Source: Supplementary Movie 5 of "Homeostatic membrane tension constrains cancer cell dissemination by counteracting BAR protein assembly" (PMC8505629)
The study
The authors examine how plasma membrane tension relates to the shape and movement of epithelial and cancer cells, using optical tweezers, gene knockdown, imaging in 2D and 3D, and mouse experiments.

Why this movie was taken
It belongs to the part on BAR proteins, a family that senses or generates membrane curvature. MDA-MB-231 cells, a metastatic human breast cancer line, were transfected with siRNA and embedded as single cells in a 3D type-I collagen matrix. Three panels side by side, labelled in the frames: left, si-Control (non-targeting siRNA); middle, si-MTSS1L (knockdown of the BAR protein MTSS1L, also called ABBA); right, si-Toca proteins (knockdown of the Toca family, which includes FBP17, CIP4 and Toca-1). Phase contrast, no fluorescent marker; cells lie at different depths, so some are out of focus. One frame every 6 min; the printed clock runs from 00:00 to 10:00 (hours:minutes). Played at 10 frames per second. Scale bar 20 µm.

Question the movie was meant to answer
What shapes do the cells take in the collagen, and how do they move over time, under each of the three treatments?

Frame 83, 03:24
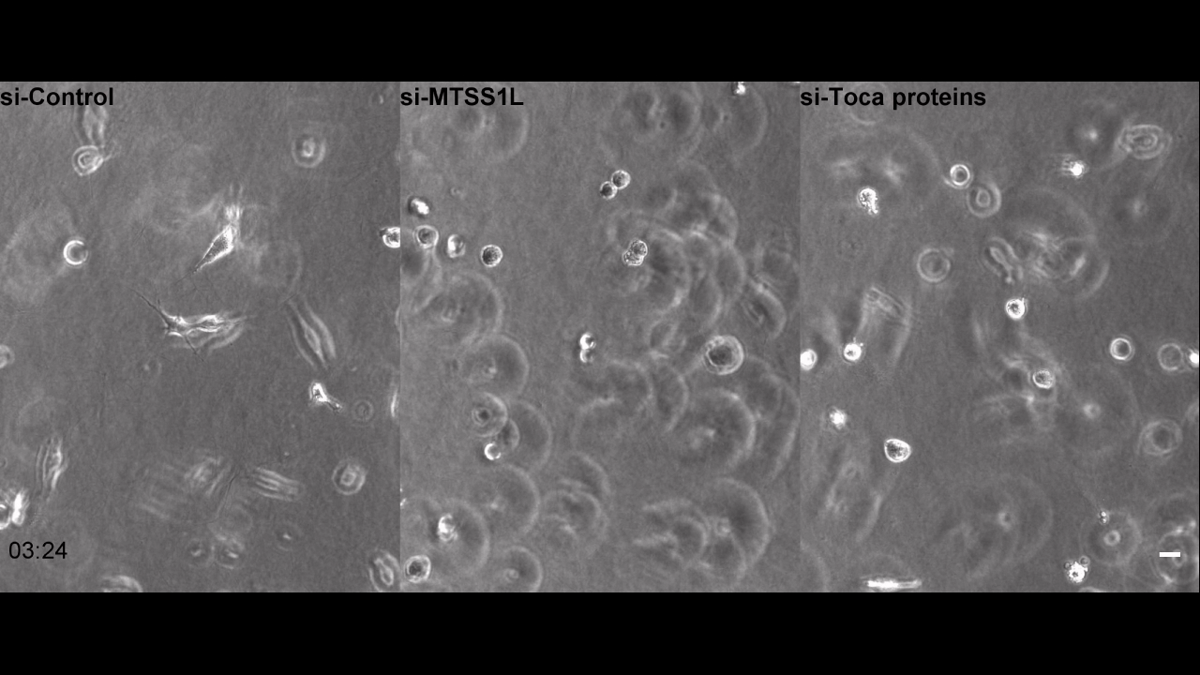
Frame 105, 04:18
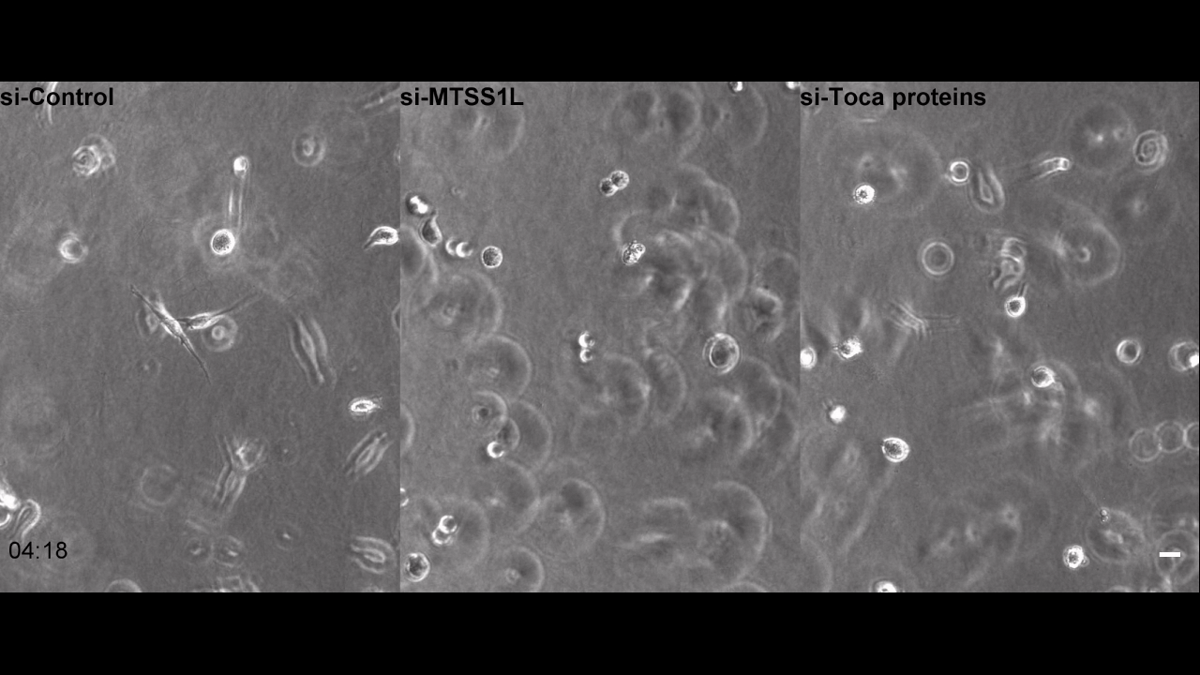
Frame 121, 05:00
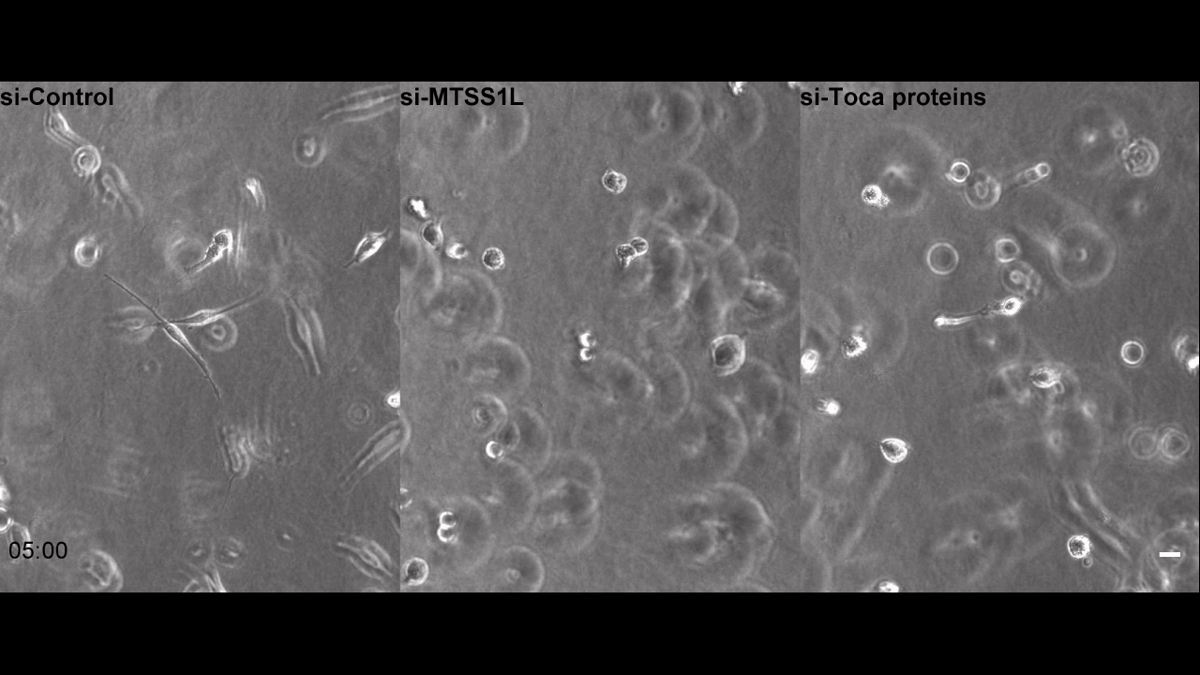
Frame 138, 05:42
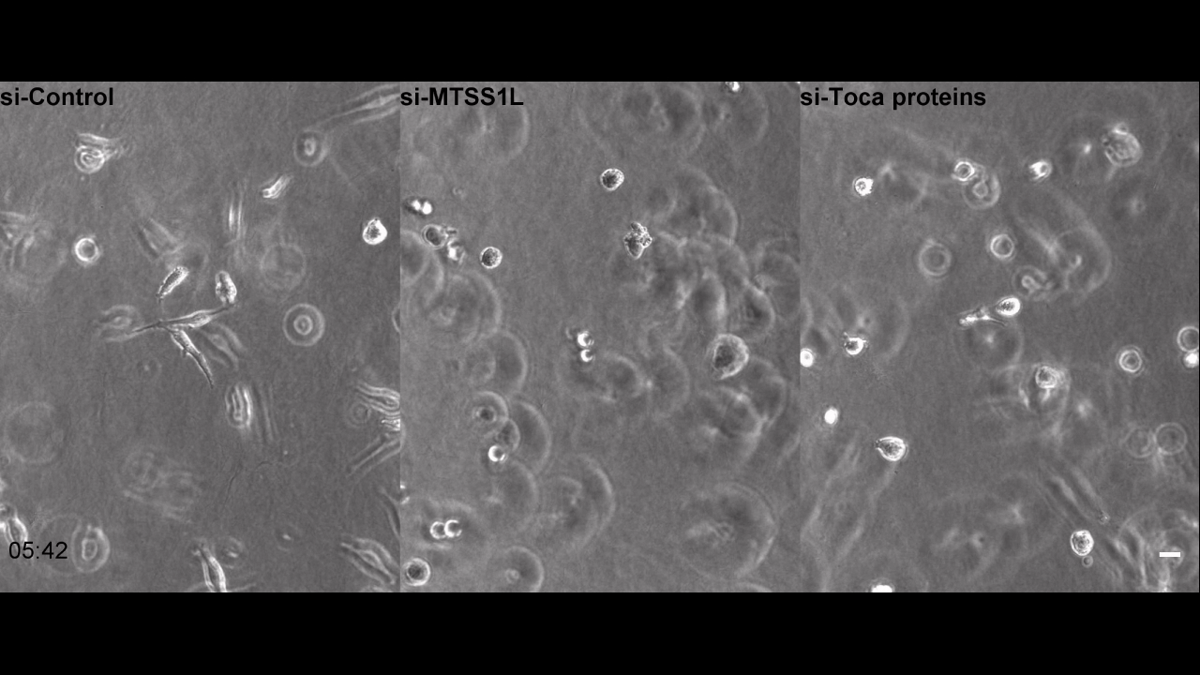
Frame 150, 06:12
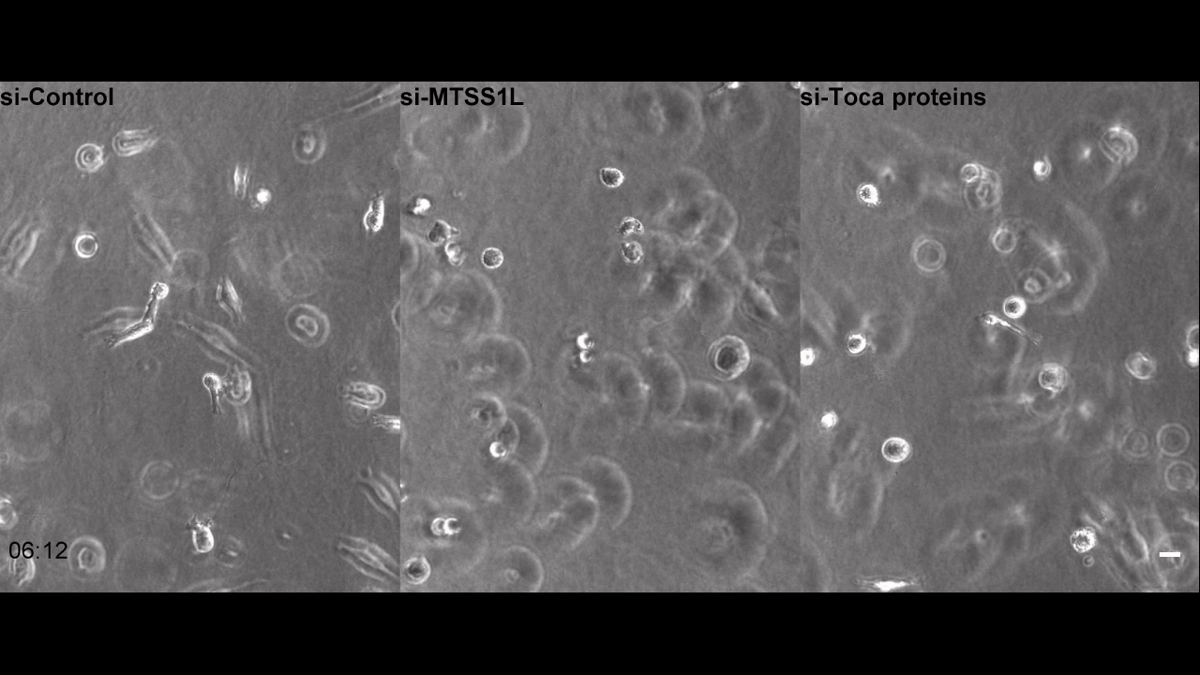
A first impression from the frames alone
MTSS1L-depleted daughters stay round and together for hours, while most in-focus control daughters repolarise within about 20-40 minutes. Seen: the pair born at about 02:42 stays compact and touching to 10:00, and the 02:36 pair is still round 95 minutes after division. Three in-focus control divisions give daughters with processes within about 20-40 minutes. Established: daughters must rebuild adhesions and membrane-deforming actin protrusions after mitosis, and I-BAR proteins favour outward curvature. Inference: MTSS1L may be needed mainly to restart protrusion from a sphere. Shape defects would then accumulate with each division. There are few pairs, and one deep control pair also looks slow.

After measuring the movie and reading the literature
Round knockdown cells divide into round daughters
Breast cancer cells lacking MTSS1L give daughters that stay round and touching for hours, but the two mothers that could be followed were already round for over two hours before dividing, so the movie gives no evidence for a special defect after division, though it cannot rule one out.

First, what could not be tested: no elongated si-MTSS1L cell was scored through division, and there is no rescue, second siRNA or DNA marker. A defect specific to mitotic exit is therefore neither shown nor excluded.

The observation is real. In 3 of 3 si-MTSS1L divisions the daughters end as touching spheres: a pair born at 2:42 and one born about 2:18-2:36 stay so to 10:00, and a third, missed by the first reader, was born at 0:18. In 3 of 3 control divisions daughters put out a first process within about 15-40 minutes. Extent in one control falls from 81 to 35 pixels and returns to 83, so the measure finds repolarisation where it is visible. Pair-to-mother areas of 1.02-1.22, against 1.25 for a control division and 1.50 for a known doublet unstacking, weakly favour true divisions.

The interpretation is not supported. Both knockdown mothers with a usable history were round for over two hours before dividing; the third had only 12-18 minutes on film. All three control mothers were elongated shortly before. So these pairs do not show a protrusive cell losing its shape at mitosis. One newborn knockdown daughter even made irregular projections at 12-24 minutes and then rounded, and an older knockdown doublet later gave a spindle cell. An in-focus si-Toca division also left a round pair to 10:00, so the outcome is not unique to MTSS1L.

Some measurements went against me. In Movie 4 a MA-ezrin mother with a process gave daughters that stayed mostly compact for about four hours, and the si-Toca mother had a short blebby process that its daughters lacked. So mother shape does not always carry over, and a general delay after division in perturbed cells stays possible. A second MA-ezrin 'division' I first cited was an existing doublet and is withdrawn. The one ezrin control division repolarised within 30 minutes.

The paper already reports the rounding: Fig. 5c, with about 77% of si-MTSS1L cells rounded and non-motile by my reading, shows touching round doublets as its examples, and Supplementary Fig. 5d shows such a pair over time. At 77%, three round pairs of three has probability 0.46 without any mitotic effect. Division was not discussed in the passages found. In collagen, division shape is known to follow interphase shape. What is left as new is a small count, not a mechanism.

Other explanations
1. MTSS1L needed specifically to restart protrusion after mitosis: about 8%. For: 3 of 3 pairs end round. Against: 2 of 2 mothers already round; si-Toca looks the same; D's daughter made projections 12-24 min after division and lost them; a KD doublet present at 0:00 gave a spindle cell at 6:24-7:00.
2. General delay of repolarisation after division in any perturbed, rounded population (not MTSS1L-specific): about 10%. For: MA-ezrin and si-Toca cases where daughters were rounder than the mother. Against: 2 cells, one with only a short blebby process.
3. Impaired abscission holding sisters together (Mtss2-Nedd9-RhoA): about 3%. Midbodies not visible in phase contrast; immobile cells would stay in contact anyway.
4. Dying or stressed cells: about 4%. They divide, keep phase texture and show small movements for over 7 h; no viability marker.
Contributing to any of these, untested: control mothers leave a collagen track, round mothers do not; depth and gel region differ between panels.

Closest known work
Nearest: PMC8505629 (source, opened): same cells, knockdown and round doublets. Left over: only the count that 3 such pairs were born in the movie, 2 from mothers already round.
PMC4872764 (opened): MDA-MB-231 and HT1080 in collagen; fraction of elongated divisions rises with protruded interphase shape, and non-protruding beta1-integrin-depleted cells have isotropic confinement. Same principle; no MTSS1L, and no daughter repolarisation timing in the passages read.
PMC7614879 (opened): MCF10A daughters re-adopt the mother's footprint; 2D, Ras.
PMC12286603 (opened): Mtss2/MTSS1L knockdown blocks cytokinesis in radial glia, with apoptosis; here cells cleave.
PMC3313965, PMC10173786 (abstracts only): paralogue MTSS1 at junctions.

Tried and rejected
Withdrawn: the MA-ezrin 'division at 12:00' in my first report. Its full history shows two cells already at 0:00, stacked and then unstacked. Withdrawn: the claim that MA-ezrin supports round mother to round daughters; the remaining MA-ezrin division has a mother with a process. The pooled six-versus-four Fisher test is void for the same reason. MA-ezrin M2 was already a doublet. Segmentation of control 1 failed, C merged neighbours; pair A at 6:48 contaminated and the si-Toca extents unreliable. First crop of control 1 misplaced, redone.

